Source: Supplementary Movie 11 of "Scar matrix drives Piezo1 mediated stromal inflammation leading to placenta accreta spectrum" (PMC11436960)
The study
The authors culture human endometrial stromal fibroblasts from patient biopsies on hydrogels that imitate either normal endometrium (soft, flat) or a uterine scar (stiff, aligned nanowrinkles, more collagen). They decidualize the cells for 4 days with a cAMP analogue and a progestin, and study how the matrix affects the fibroblasts and their interaction with trophoblasts.

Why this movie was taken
It is part of the tests of cell contractility and calcium signalling. Live decidualized fibroblasts are shown in two panels: left, DMSO (vehicle control); right, blebbistatin, a myosin II inhibitor. The orange signal is most likely the calcium dye Calbryte 590-AM (brighter when calcium rises), which the methods say was used with blebbistatin to avoid the drug's autofluorescence. Images were taken at about 1 frame per second; the printed clock runs from 0 to 120 s. The substrate is not stated for this movie, and neither are the drug dose and scale. Drugs were generally given during the last day of decidualization.

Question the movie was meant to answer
Does inhibiting myosin II affect calcium dynamics in decidualized fibroblasts, and if so how?

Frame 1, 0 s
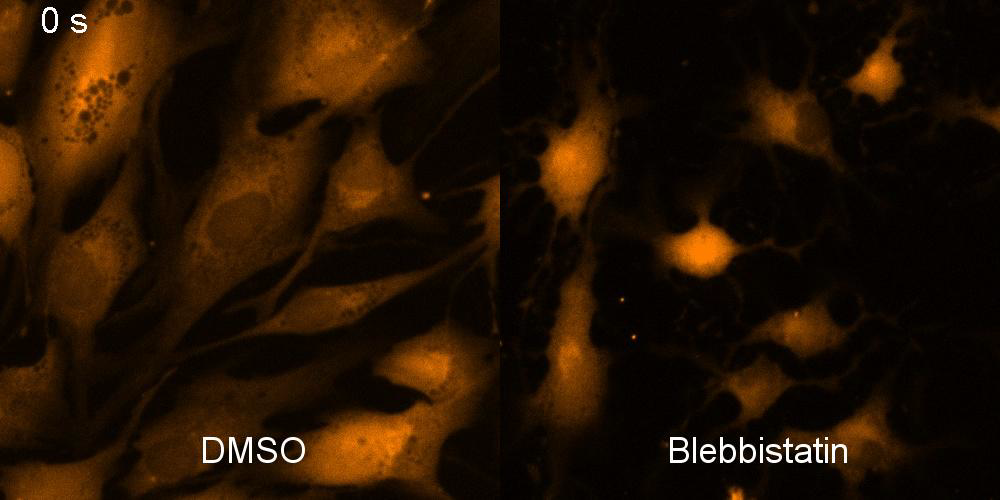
Decidualized stromal fibroblasts keep cytosolic calcium low by pumping it into the ER and out of the cell. In fibroblasts generally, calcium rises when IP3 receptors release the ER store or when plasma membrane channels open, some of them gated by membrane tension. Calcium and contraction are linked both ways: calcium-calmodulin activates myosin light-chain kinase, while myosin II pulling on actin and adhesions can tension those channels. Blebbistatin blocks the myosin motor, so the experiment asks whether calcium activity depends on that pulling.

The drug has already changed the cells' architecture. Control fibroblasts are broad and well spread, overlapping their neighbours, with dimmer oval nuclei and, in some, clusters of dye-excluding vacuoles, possibly lipid droplets. Treated cells have compact bodies with thin, branching arms, as expected when actin protrusions persist but myosin II can no longer maintain tensioned stress fibres or retract tails; their contacts are sparser.

Calcium dynamics cannot be judged from one time point. Dye signal varies from cell to cell in both conditions, and the brightest treated cell bodies may simply be thicker or more heavily loaded, since this single-wavelength dye does not separate those effects from calcium. This frame is therefore each cell's own starting reference.

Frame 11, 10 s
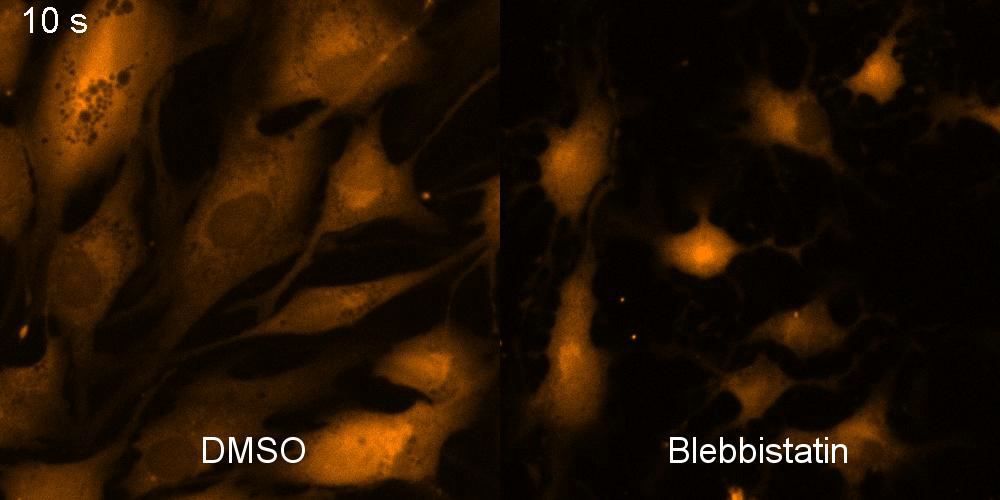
Many fibroblasts in both conditions are clearing calcium after rises that began before recording. The control cell at the left edge loses about half its excess Calbryte signal by 7 s and about 70% by 10 s. Under blebbistatin the upper-left cell, the compact central cell, its lower-right neighbour and the small cell beside the upper central one all dim as well. Other cells in the same panels hold steady, so bleaching explains none of these falls, and outlines do not change, which argues against thinning. Recovery over seconds fits SERCA refilling the ER and plasma-membrane pumps exporting calcium; those pumps run on ATP without needing myosin II. Much of the initial brightness of these treated cells was therefore calcium, not just thickness or loading.

The triangular and spindle-shaped control cells brighten slightly and gradually, possibly small calcium rises, but no sharp spike or wave crosses between cells. Blebbistatin has not abolished calcium changes: the treated cells were evidently active before the movie began.

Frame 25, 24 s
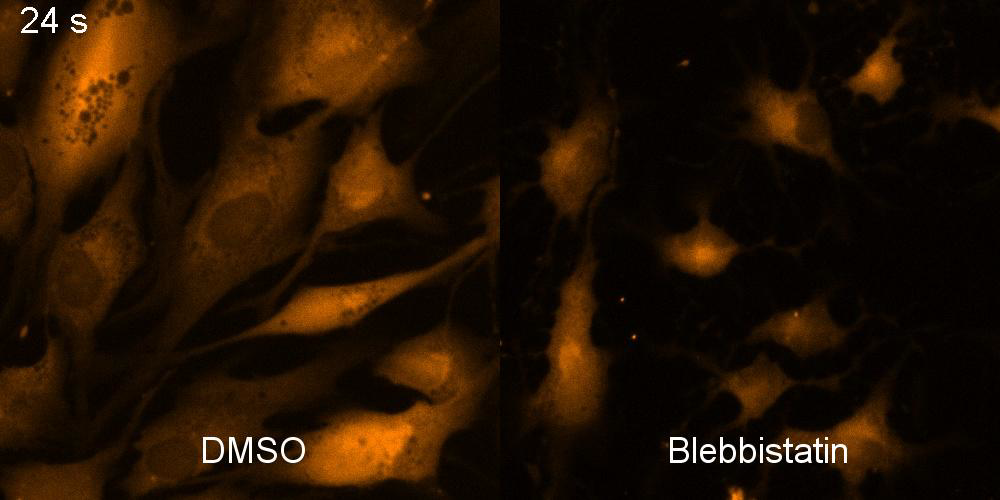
A control fibroblast is in the middle of a calcium rise of its own. The long spindle-shaped cell brightens slowly from about 9 s, fastest between 15 and 19 s, and is roughly doubled by 24 s. Its body and tapering arm brighten together while its outline stays put, so calcium is probably rising throughout the cytosol rather than the cell thickening. IP3 receptor release could do this, as could channel entry, perhaps tension-gated; the dye cannot tell them apart. The triangular cell peaks near 18 s, about 30% above its start, then slips back, so its rise stays small. Neither spreads visibly into the cells they touch.

Under blebbistatin the upper-left and compact cells finish most of their calcium clearance; cells beside them stay level, so this is not bleaching. A bottom treated cell starts to brighten from about 17 s, by a little over 10% so far, a slow and modest rise. Cells with working myosin II may start larger rises here, but one event against one is too little to conclude that.

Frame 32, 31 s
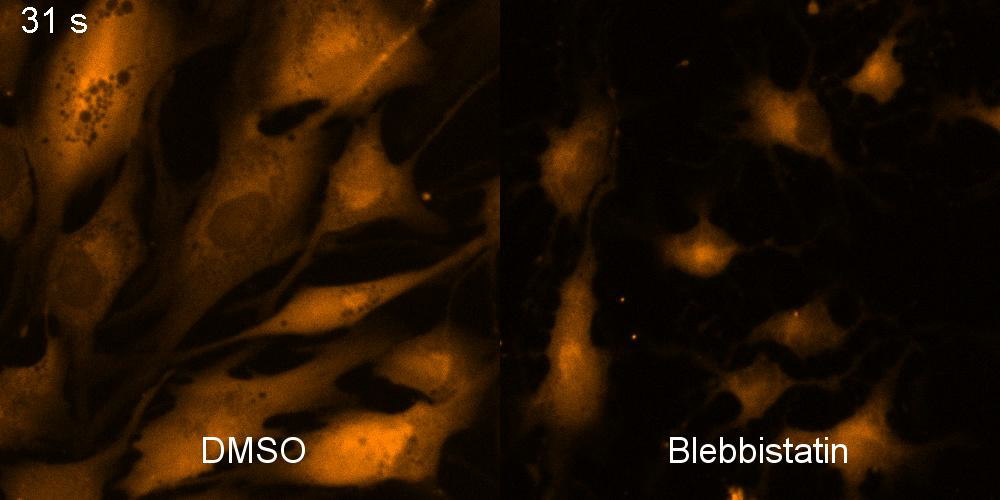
A second control fibroblast raises its calcium, and the rise travels through the cell. The broad, dim cell below the spindle-shaped one begins to brighten around 25 s in the arm nearest that cell, and the front moves along its body to reach the nucleus at the other end by about 30 to 31 s. A front taking about 5 s fits a regenerative wave, in which calcium from open IP3 receptors triggers those further along. Its nucleus, darker than the cytoplasm at 24 s, stops standing out as calcium enters, probably through nuclear pores. The outline holds, so this is not a visible contraction.

The spindle cell fades only slightly. The new rise comes about 9 s after that one, so a delayed signal between these neighbours is possible, but no front is seen crossing and independent firing fits as well. The upper control cell, with the thin process lying across it, also starts to brighten from about 28 s.

The bottom treated cell keeps rising gently to about 30% above its start, its darker nuclear region filling in, so calcium rises do begin under blebbistatin, though smaller and slower so far.

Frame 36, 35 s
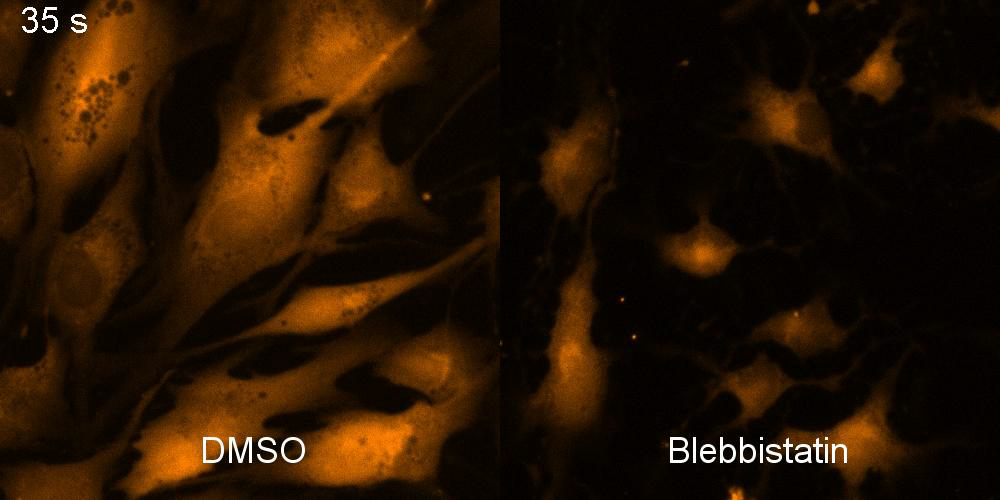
A third control fibroblast has fired, and its calcium rise is travelling through the cell. In the large central cell, Calbryte brightens first around 32 s at the shoulder touching the upper cell, fills the cytoplasm above the nucleus by 33 to 34 s and reaches the nuclear region at about 35 s, when the nucleus is harder to distinguish. The cytoplasm beyond the nucleus and the tail are still dim. An advancing front fits a regenerative wave, in which calcium from open IP3 receptors helps trigger those further along. Channel entry could have started it.

The upper cell's own modest rise came just before, half complete by about 30 to 31 s and peaking near 33 to 35 s. Contact or gap-junction signalling from it is therefore possible, though unproven. The other shoulder, where the crossing process joins, brightens about 2 s later than the first, so the process is not the likely entry point. The triangular cell does not follow.

The bottom treated cell nears its peak, about 35% above its start. No other treated fibroblast starts a rise. Control cells fire more strongly so far, although sparser contacts under blebbistatin could contribute.

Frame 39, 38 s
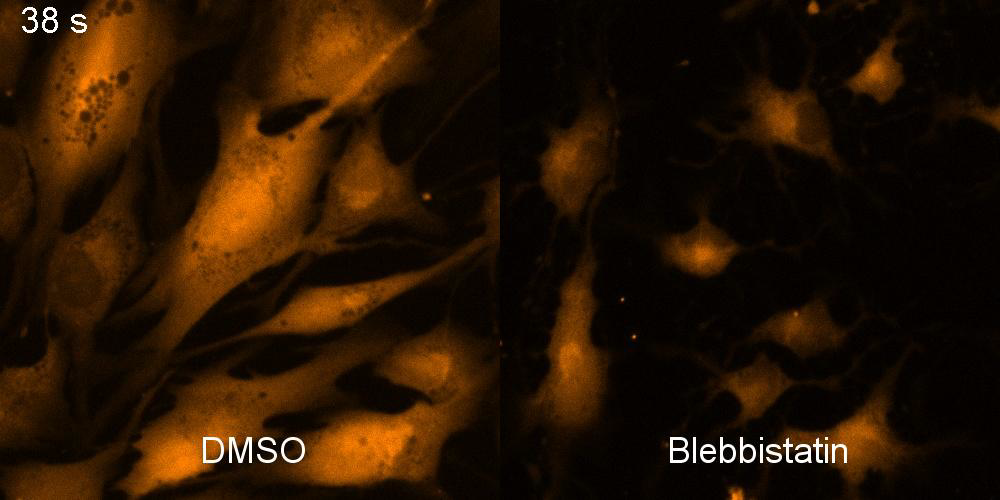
The central control fibroblast's calcium wave is still spreading, carrying the rise into the nucleus and down toward the tail. At 35 s the tail and the cytoplasm below the nucleus were still dim; the front passes them progressively through 36 to 38 s and has not yet reached the tip. The starting end stays bright as the front advances, so release is outpacing clearance, as expected if calcium recruits further IP3 receptors along the ER.

The oval nuclear region barely stood out at 35 s but becomes the cell's brightest part by 37 to 38 s. It lags the cytoplasm around it by only about a second, so calcium probably enters freely through nuclear pores. Its signal multiplies more than that of the surrounding cytoplasm, which thickness alone cannot explain; dye trapped in cytoplasmic organelles, or different dye behaviour in the nucleus, could, so nuclear calcium need not be higher than cytosolic.

The adjoining triangular cell does not follow, and the upper cell is already fading. The spindle and lower cells remain elevated. The bottom treated cell holds its small rise, and no other treated body starts one.

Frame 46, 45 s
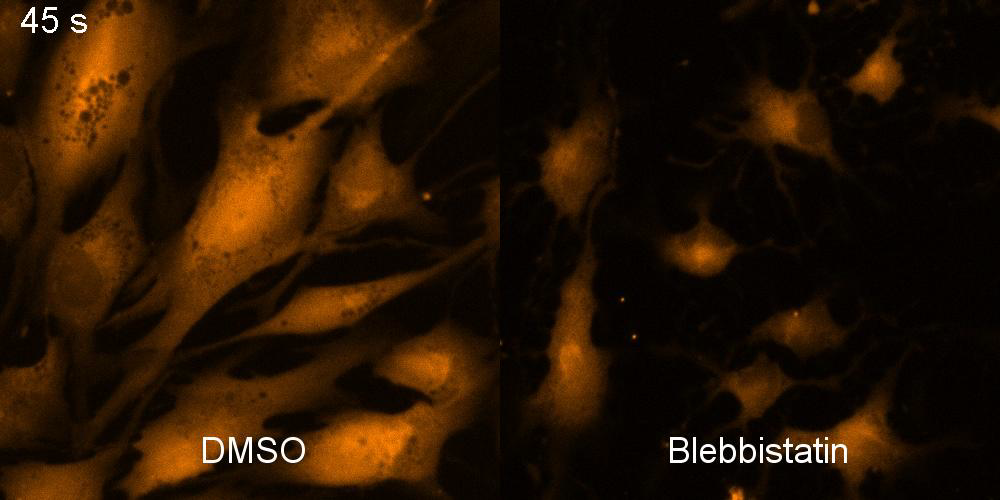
The central control fibroblast passes from calcium release into recovery. Its wave half-fills the far end of the tail at about 40 s, so the full crossing takes about 8 s. The nuclear region peaks near 41 s, and by 45 s the starting end has dimmed while the tail stays raised. Recovery beginning where release began fits IP3 receptors closing, probably through calcium-dependent inhibition and store depletion, while SERCA and plasma-membrane pumps take over. The nuclear region and the cytoplasm around it fade in proportion, so nuclear calcium probably drains through the pores as fast as the cytosol is cleared.

The vacuole-containing neighbour beside the tail begins to brighten at about 42 s, roughly 4 s after the front passed, and is up by about a quarter at 45 s. Delayed spread is possible, but no front crosses. A cell cut off at the lower left has also been rising slowly since about 30 s. The spindle, lower and upper cells decline.

Under blebbistatin the upper-left cell, the small cell beside the upper central one and some thin arms of the upper central cell brighten by up to about 10% from 40 s, while their neighbours stay flat: probably small calcium rises.

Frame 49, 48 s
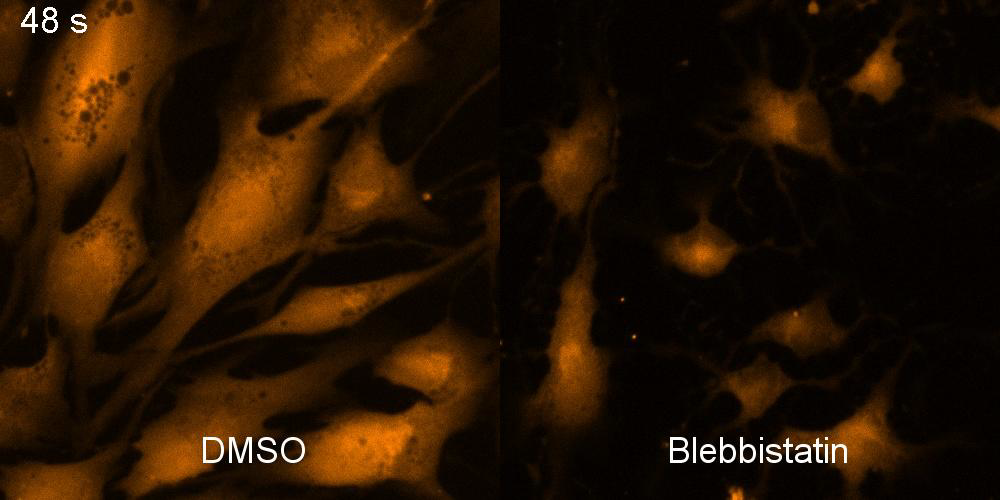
The vacuole-containing control fibroblast now fires in earnest. Its slow climb steepens after 45 s: the cytoplasm around the vacuoles is half-way up by about 46 s, the upper arm and nucleus by 47 to 48 s, while the processes below the body are still dim. The dark nucleus loses its contrast with the cytoplasm about a second behind it. A few seconds of slow build-up followed by a steep rise fits IP3 receptors opening sparsely until released calcium recruits the rest.

The slow climb began about 4 s after the central cell's wave front ran through the adjacent tail, so delayed spread through contact, gap junctions or released ATP is possible, but independent firing remains equally open.

The central cell keeps recovering, its nuclear region fading together with its cytoplasm. The cell at the lower left is still rising, and another at the top corner begins to brighten. Treated cells hold their small increases with no further change.

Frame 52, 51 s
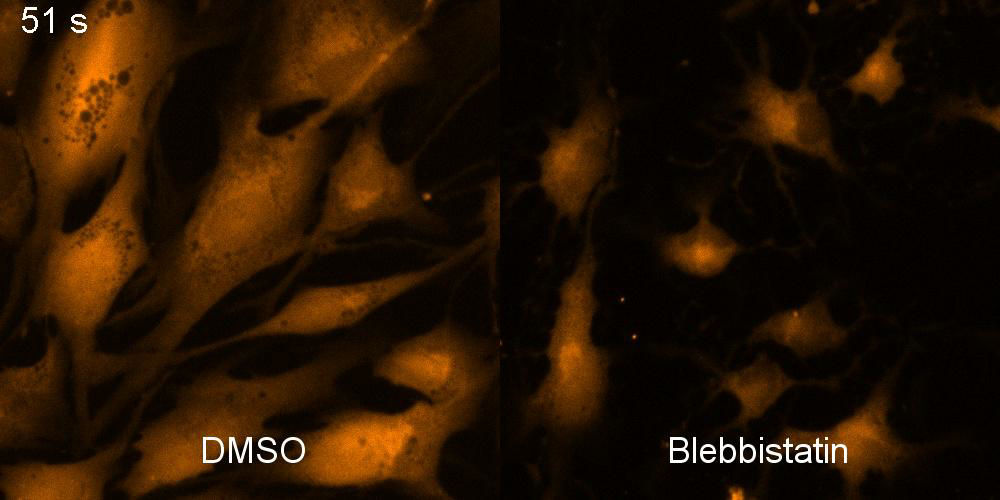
The vacuole-containing control fibroblast is still raising its calcium. The rise now runs into the processes below its body, which fill at about 50 to 51 s, so it spreads through the cell over about 4 to 5 s. The area below the vacuoles keeps brightening through 49 and 50 s and becomes the brightest part of the body by 51 s, as the central cell's nucleus did, with its half-rise only about a second behind the cytoplasm; that fits calcium passing readily through nuclear pores. The vacuoles stay dark and in place, so the cell is not visibly contracting.

The central fibroblast keeps clearing calcium: its nuclear region dims steadily and by 51 s barely exceeds the cytoplasm. The two neighbours are thus in opposite phases, so their calcium levels are not tightly coupled. The cut-off cell at the top corner climbs.

Under blebbistatin the left arms of the upper central cell brighten from about 49 s, ahead of its body, and the upper-left cell edges upward, so calcium rises are probably starting there.

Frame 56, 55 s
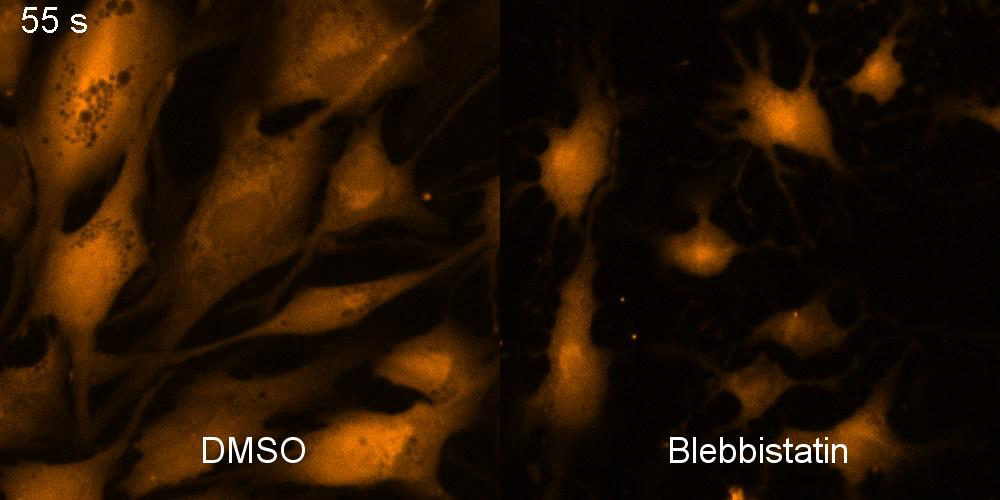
Blebbistatin-treated fibroblasts now mount large calcium rises. In the upper central cell, the arms on its left that began brightening near 49 s are followed by the left of the body, half-way up by 53 to 54 s, and then by the dim oval beside its bright centre, probably the nucleus, which is filling at 55 s. The upper-left cell climbs steeply from about 52 s. The small cell beside the upper central one and the compact cell below also edge up, while other treated cells stay flat, so no panel-wide imaging shift explains this. The upper-left cell was already clearing calcium at the start, so it can fire repeatedly.

Treated cells therefore retain a working calcium release or entry route, and my case that myosin II is needed to start rises weakens. In human mesenchymal stem cells blebbistatin stopped ER release evoked by pulling on the membrane, but not membrane calcium entry (PMC4337650), so spontaneous rises may use triggers that need no pulling. Four cells rising together could reflect a diffusible signal such as ATP, or coincidence.

The central control fibroblast nears rest: its nucleus is again darker than the cytoplasm, about 14 s after its nuclear peak.

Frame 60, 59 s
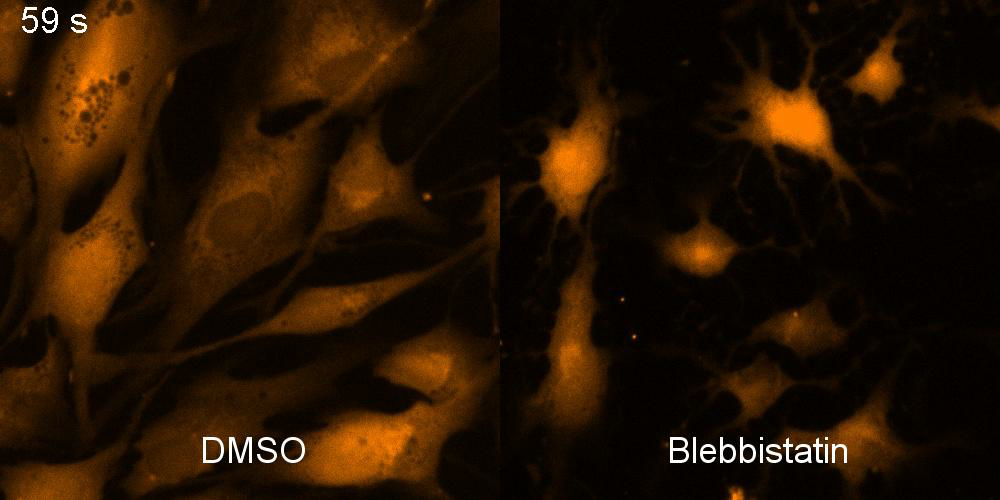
The upper central blebbistatin-treated fibroblast carries a calcium wave across itself, much as the control cells did, so a travelling wave probably does not need myosin II pulling. The arms on its left led, the body followed, and the right side of the body is nearly full by 57 s; the arm at its lower right then fills into its branches by about 59 s. The crossing takes about 8 s, like the central control cell's, and fits calcium from IP3 receptors recruiting neighbouring receptors. Part of the body reaches the display limit, so its peak is slightly clipped.

The upper-left treated cell rises about 2.5-fold, a size similar to control rises, and its climb is slowing at 59 s as release and clearance approach balance. The small cell beside the upper central one brightens further, and the compact cell creeps up more slowly, so neighbouring cells respond at very different speeds.

In the control, the central fibroblast's nucleus is clearly darker than its cytoplasm, the vacuole-containing and upper cells fade, and a process at the right edge starts to brighten.

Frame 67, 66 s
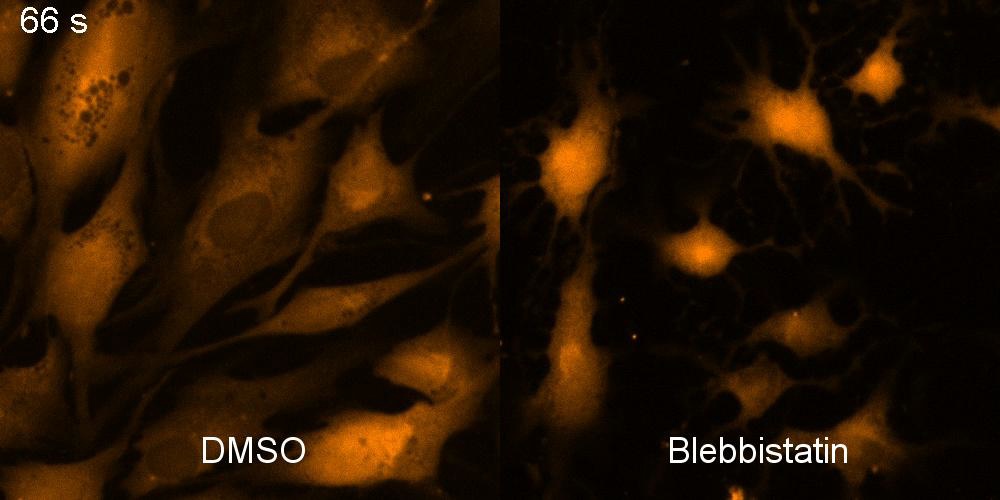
The compact blebbistatin-treated fibroblast accelerates its calcium rise. It had crept up since about 52 s and climbs faster from about 61 s, reaching well above its starting level of that climb by 66 s. Its body and the thin arm on its right brighten together while its outline holds, so calcium is probably rising rather than the cell rounding up. It was bright and clearing at the start of recording, so this too is probably a repeat. The small cell beside the upper central one peaks near 65 s, and the compact cell's lower-right neighbour begins to rise at about 63 s. This spread of onsets across neighbours allows a diffusible signal such as ATP, but no front crosses between cells and independent firing remains possible.

The upper central treated cell has moved into clearance, dropping from the display limit after about 61 s in its body and left arms, then in the lower-right branches that filled last. Calcium removal therefore proceeds without normal myosin II activity.

In the control, the vacuole-containing cell fades further, the upper cell's nucleus re-emerges as a dark oval, and a process at the right edge brightens about 1.7-fold, a rise in a cell mostly out of view.

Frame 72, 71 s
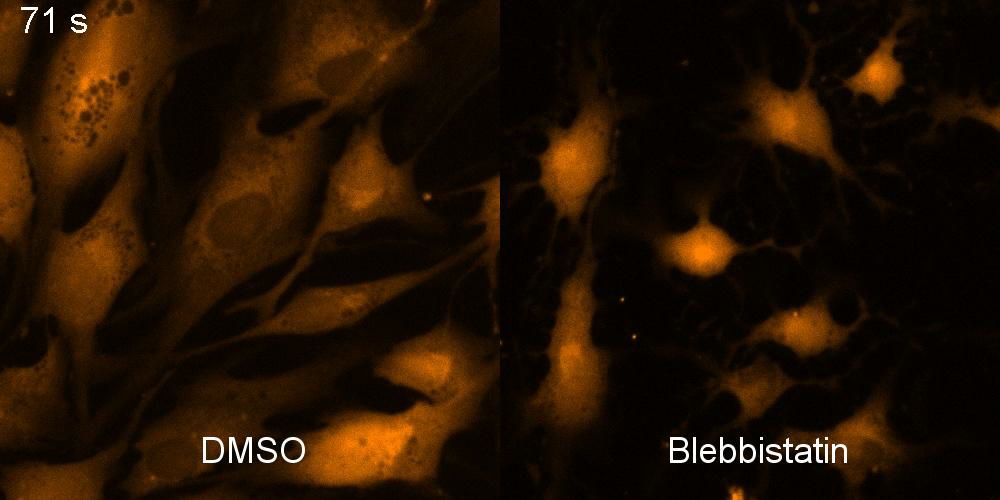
A control fibroblast at the left edge, cut off by the field, fires abruptly: its Calbryte signal climbs from about 67 s, is half-way up by 70 s, and by 71 s the nucleus, dark at 66 s, is hidden in the bright cytoplasm. It lies where a cell was clearing calcium at the start, so the same fibroblast has very probably restored its stores and fired again in just over a minute.

Under blebbistatin, the fibroblast below and to the right of the compact cell climbs steeply across its body and right arm, having started near 63 s. The compact cell stays high, and its right arm fills further toward the tip. Rises in treated cells take from about 5 s to nearly 20 s, and control rises about 5 to 14 s, so the speeds overlap and no slowing by the drug is evident.

The upper central treated cell keeps clearing calcium, leaving a brighter centre that was already bright at rest, probably thick perinuclear cytoplasm; its nucleus dims in step with the rest of the cell. The sequential treated rises permit cell-to-cell signalling but do not show it.

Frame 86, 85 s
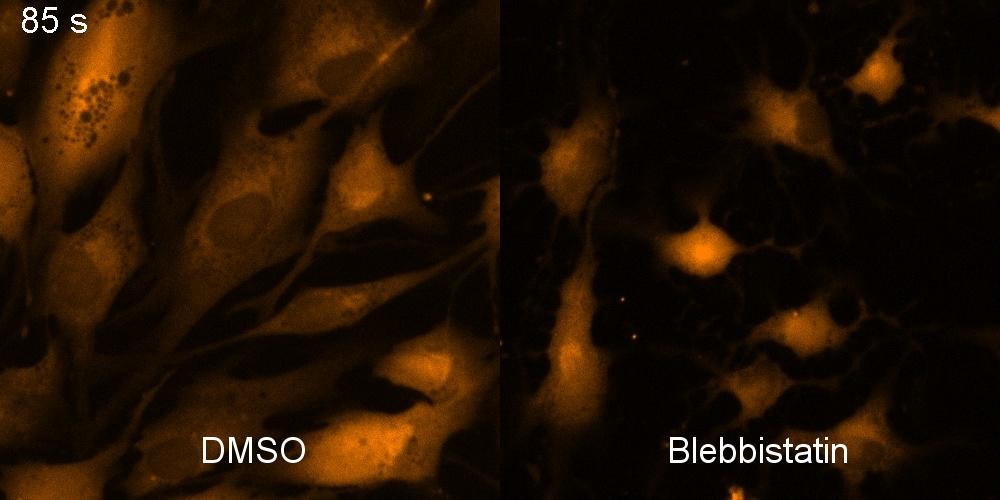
Recovery now dominates in both conditions, and its timing overlaps. In the upper central blebbistatin-treated fibroblast, the dim nucleus re-emerges by 76 to 78 s, about 15 s after the body's peak and close to the central control cell's timing. Calcium removal from nucleus and cytoplasm therefore probably needs little myosin II pulling. The upper-left treated cell and the small cell beside the upper central one also fade, and in the former a darker oval, probably its nucleus, appears.

The vacuole-containing control fibroblast clears more slowly: its nucleus turns darker than the cytoplasm only by 83 to 85 s, about 30 s after its nuclear peak. The left-edge control cell peaks near 75 s, then declines.

The compact treated cell stays raised for about 20 s, suggesting that continued release or entry balances removal, whereas its lower-right neighbour peaks near 77 s and is already falling from about 80 s. No large new rise begins in either condition.

